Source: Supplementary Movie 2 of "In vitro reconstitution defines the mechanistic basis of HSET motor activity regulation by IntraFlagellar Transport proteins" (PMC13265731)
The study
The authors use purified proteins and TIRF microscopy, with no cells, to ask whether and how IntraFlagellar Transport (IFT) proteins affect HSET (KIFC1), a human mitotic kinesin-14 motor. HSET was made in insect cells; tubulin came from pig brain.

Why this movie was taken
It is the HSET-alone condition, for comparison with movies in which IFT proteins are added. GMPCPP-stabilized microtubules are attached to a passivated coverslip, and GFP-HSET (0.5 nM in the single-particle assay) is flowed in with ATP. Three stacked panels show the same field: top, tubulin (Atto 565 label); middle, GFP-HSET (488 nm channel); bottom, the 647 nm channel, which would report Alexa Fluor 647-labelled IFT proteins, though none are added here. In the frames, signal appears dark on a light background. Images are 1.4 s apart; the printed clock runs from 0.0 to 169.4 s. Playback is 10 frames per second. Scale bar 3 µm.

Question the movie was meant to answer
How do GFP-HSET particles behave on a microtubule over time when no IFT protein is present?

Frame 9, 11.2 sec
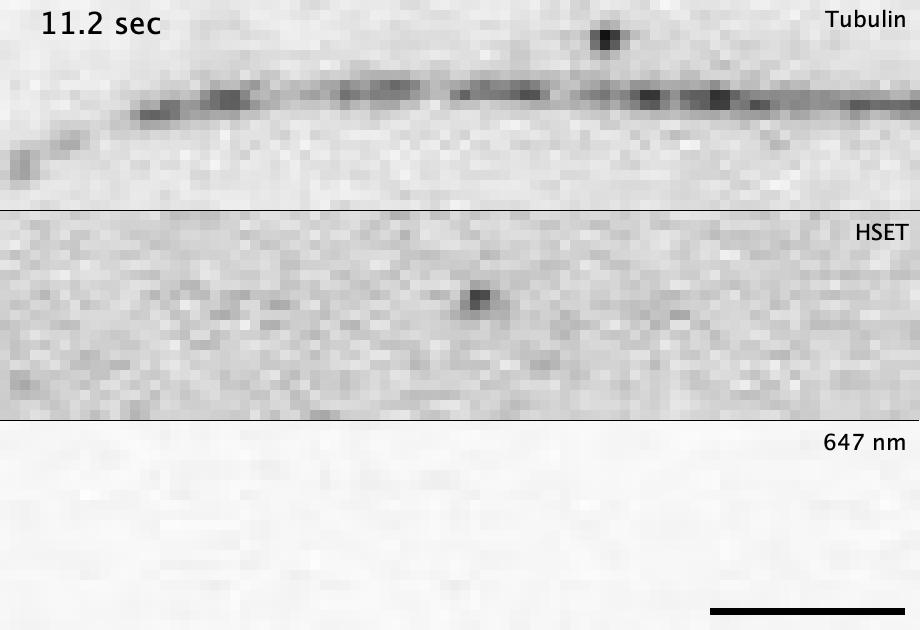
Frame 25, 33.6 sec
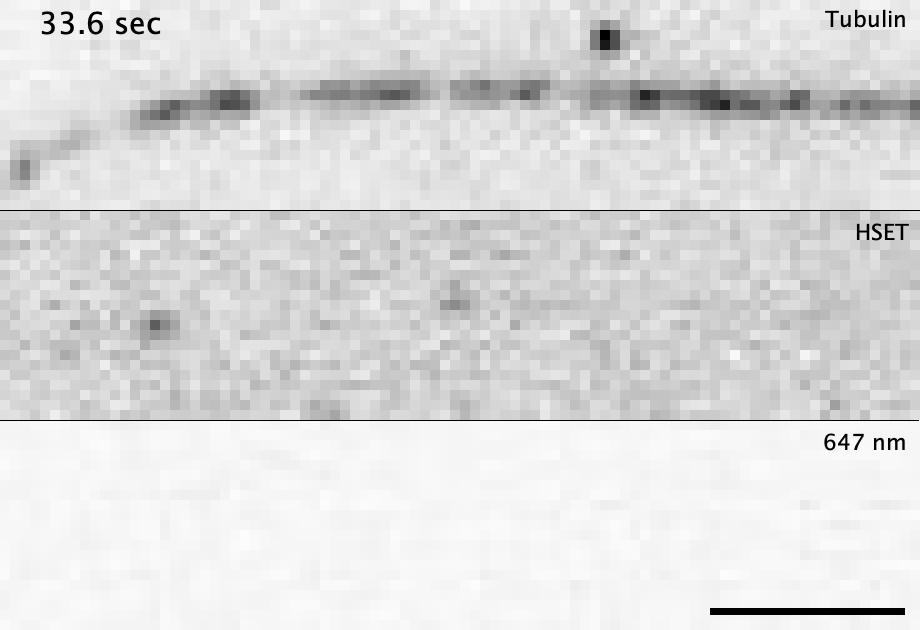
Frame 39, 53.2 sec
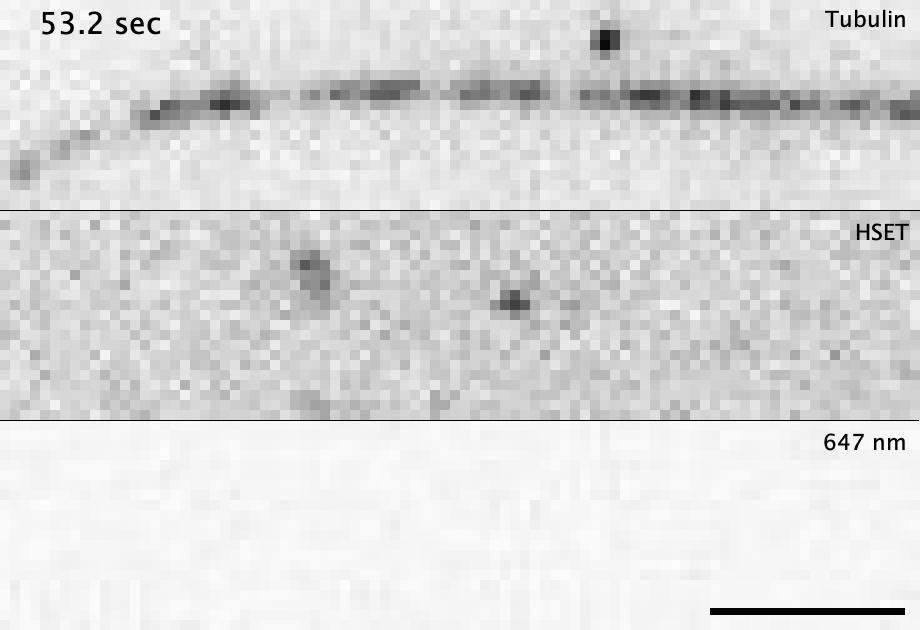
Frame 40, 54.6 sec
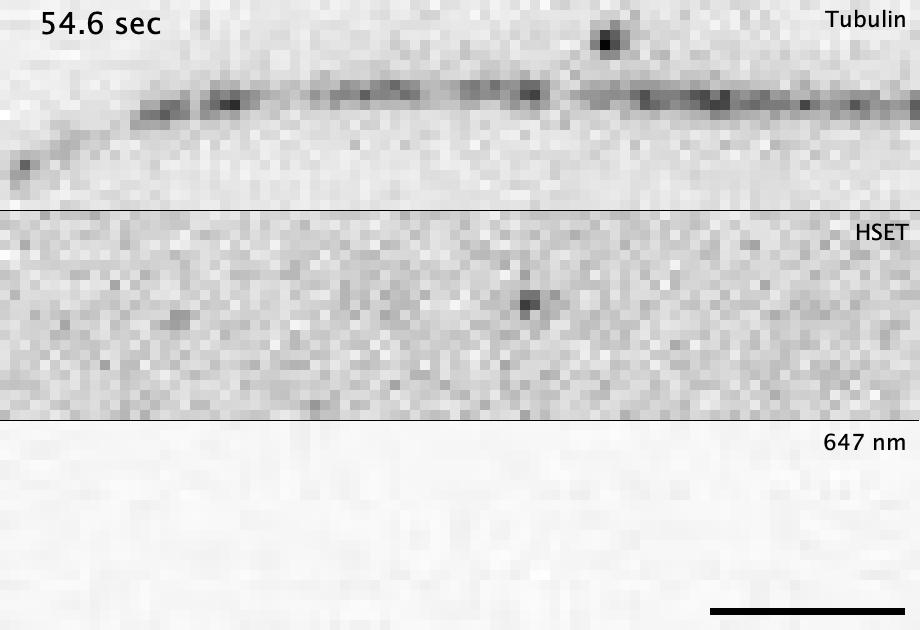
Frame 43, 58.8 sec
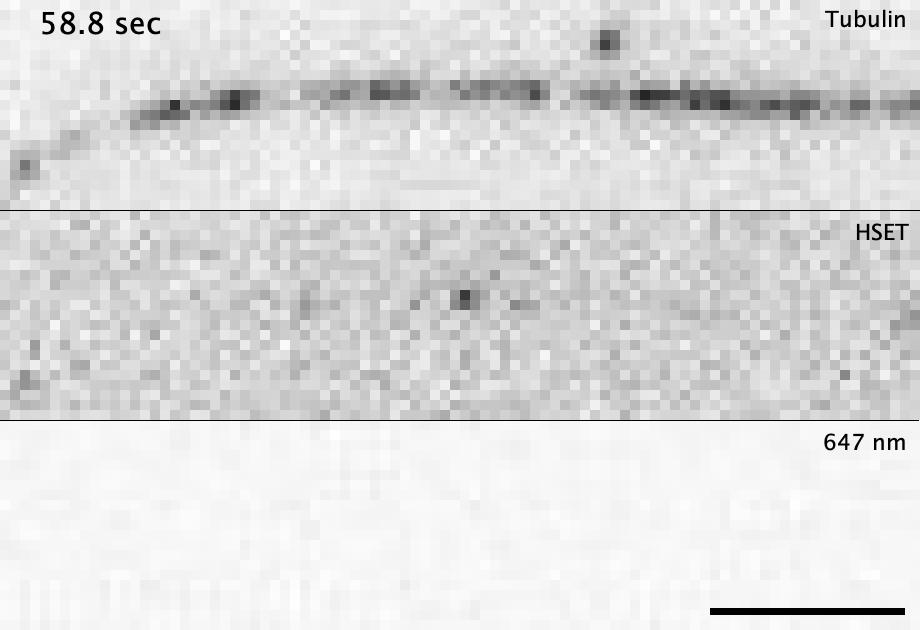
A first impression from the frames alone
The 'freely diffusing' HSET is confined: it shuttles for about 53 s within roughly 1.3 µm. Seen: after drifting in during 0-8 s, the particle stays in one corridor until 61.6 s. It turns back near the same far place (14.0, 28.0, about 40.6, 53.2-54.6, 61.6 s) and near the same close place (23.8, 36.4-37.8, 46.2 s, roughly again at 58.8 s). The corridor roughly matches one labelled tubulin block, and the turning points lie near its edges. Established: a free one-dimensional walker with D of 0.06-0.1 µm²/s should cover about 4-5 µm on average in 53 s, so a range near 1.3 µm is very unlikely. Inference: HSET may be reflected by lattice barriers (annealing junctions, defects, surface contacts) or may hop between two weak traps. The notes used the reversals only as evidence for free diffusion and missed the limited range. This also means the short-step D does not describe long-time transport.

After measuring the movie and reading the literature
One diffusing motor lingers in a short stretch
One kinesin-14 motor (1 of 1 long back-and-forth track that could be tested this way) stays within about 1.8 micrometres of a microtubule for nearly a minute, less spread than free wandering usually gives, but it crosses the supposed boundaries, and one track cannot separate sticky spots from chance.

The test that would settle this, many long tracks on many microtubules, cannot be run: one narrow track exists, and a second long track on the same microtubule looks free.

HSET is a kinesin-14 that, alone, wanders back and forth on a microtubule rather than walking. The first reader proposed that the main particle is confined for 53 s within 1.3 µm, turning at the edges of one tubulin block.

The shuttling is real. One dominant spot, found in 42 of 42 frames by a detector with no motion prior, enters, moves back and forth in frames 7-48, then leaves in two large steps. The corridor is 1.79 µm, not 1.3 µm. The boundary claim fails: only 1 of 11 turns lies within a pixel of its gap, the spot is clearly past the left gap in 3 frames, and it crosses the right gap when entering and leaving. The gaps are not walls.

Is it confined? The mean squared displacement flattens near 0.4-0.5 µm². Free walks would average 3.5-3.9 µm. Allowing for the choice of window within the first mobile phase, so narrow a range has p 0.02-0.05, and a confinement model p=0.025. Against this, the probability is 0.065-0.15 if all mobile frames are searched, confinement is not favoured over the whole first phase (p=0.15), and the later track fits free diffusion (p=0.87-0.97). The test finds a true box only about half the time, so these nulls are weak too.

Sticky sites remain a live rival (about 38%) to chance lingering (about 47%). For them: after leaving, the spot locks in place for about 38 s with 0.036 µm scatter, and 4 of 5 far turns lie beside a weak fixed focus that predates its arrival. Against them: other motors show no extra landings there once the steady focus is subtracted (3 of 34 events), the far turns are not unusually tight, and no lasting focus marks the near end. What such sites would be is untested.

Neither of the two other movies opened holds a comparable track.

The source paper prints this very kymograph as Fig. 1d and calls the behaviour diffusive with frequent directional switches. No displacement analysis appears in the passages read. The nearest paper opened measured HSET diffusion at 0.063 µm²/s over 5 s, matching the short-step value here. "Diffusive" stands; long-time behaviour remains unmeasured.

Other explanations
(1) Sticky lattice or surface-contact sites slow and re-catch the motor, about 38%. For: 27-frame pin at col 61.6; 4 of 5 far turns lie within 1 px of the fixed focus at col 51.5, P=0.025 in a featureless box (post hoc; the focus may also pull the fits); the focus was present before the spot arrived. Against: 8 of 32 other events in frames 53-122 fall at cols 51-53, but only 3 of 34 once the steady focus is subtracted, no more than elsewhere, so there is no evidence of repeated new landings; no lasting focus at the near end (col 47 falls to about 3); far-turn scatter is not unusually tight (P=0.26).
(2) Reflecting barriers at tubulin gaps, about 4%. Against: both gaps are crossed; 1 of 11 turns lies within 1 px of the matching gap. Labelling gaps need not be defects (inference).
(3) Different motors joined into one track, about 8%. For: second spots in 4 of 42 frames. Against: one dominant spot in 42/42.
(4) Drift or localisation artefact, about 3%. Against: vertical tubulin stripes; SD 0.036 µm during the pin.

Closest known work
Nearest, PMC6037785 (opened): EGFP-HSET on GMPCPP microtubules; bidirectional diffusion, D = 6.3x10^4 nm²/s (n=206) from MSD over the first 5 s; tail-less motor gives static contacts. Same: protein, lattice, D. Differs: low salt, short lags; no long-time confinement in the passages read. Left as new: one track whose spread over nearly a minute is narrower than that D usually gives, at about p 0.02-0.05 (0.065-0.15 on the broadest search).
PMC5347089 (opened): kinesin-1 at annealed defects dissociates early and does not pause preferentially; directed motor, and it speaks against defects as pause sites.
PMC5992172 (abstract only): kinesin-14 Ncd tail diffuses along microtubules.
PMC10863257 (abstract only): tau movement and confinement in living cells.

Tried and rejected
Reflecting barriers at tubulin gaps: rejected, both crossed. Event clustering at the col 51.5 focus: disappears after subtracting the steady focus (8 of 32 to 3 of 34), dropped as evidence. Tubulin density setting HSET density: correlation -0.02. Joined tracks as main cause: not supported. Drift and repeated frames: none seen. Localisation error as sole source of the flat MSD: 0.036 µm against steps of about 0.4 µm rms; motion blur can add more. The tracker was hijacked by a brighter spot in frames 81-83; the late track was retested without it. Fixed camera pattern behind the foci not fully excluded: two foci fall at similar columns in Movies 2 and 3, other spots do not match.

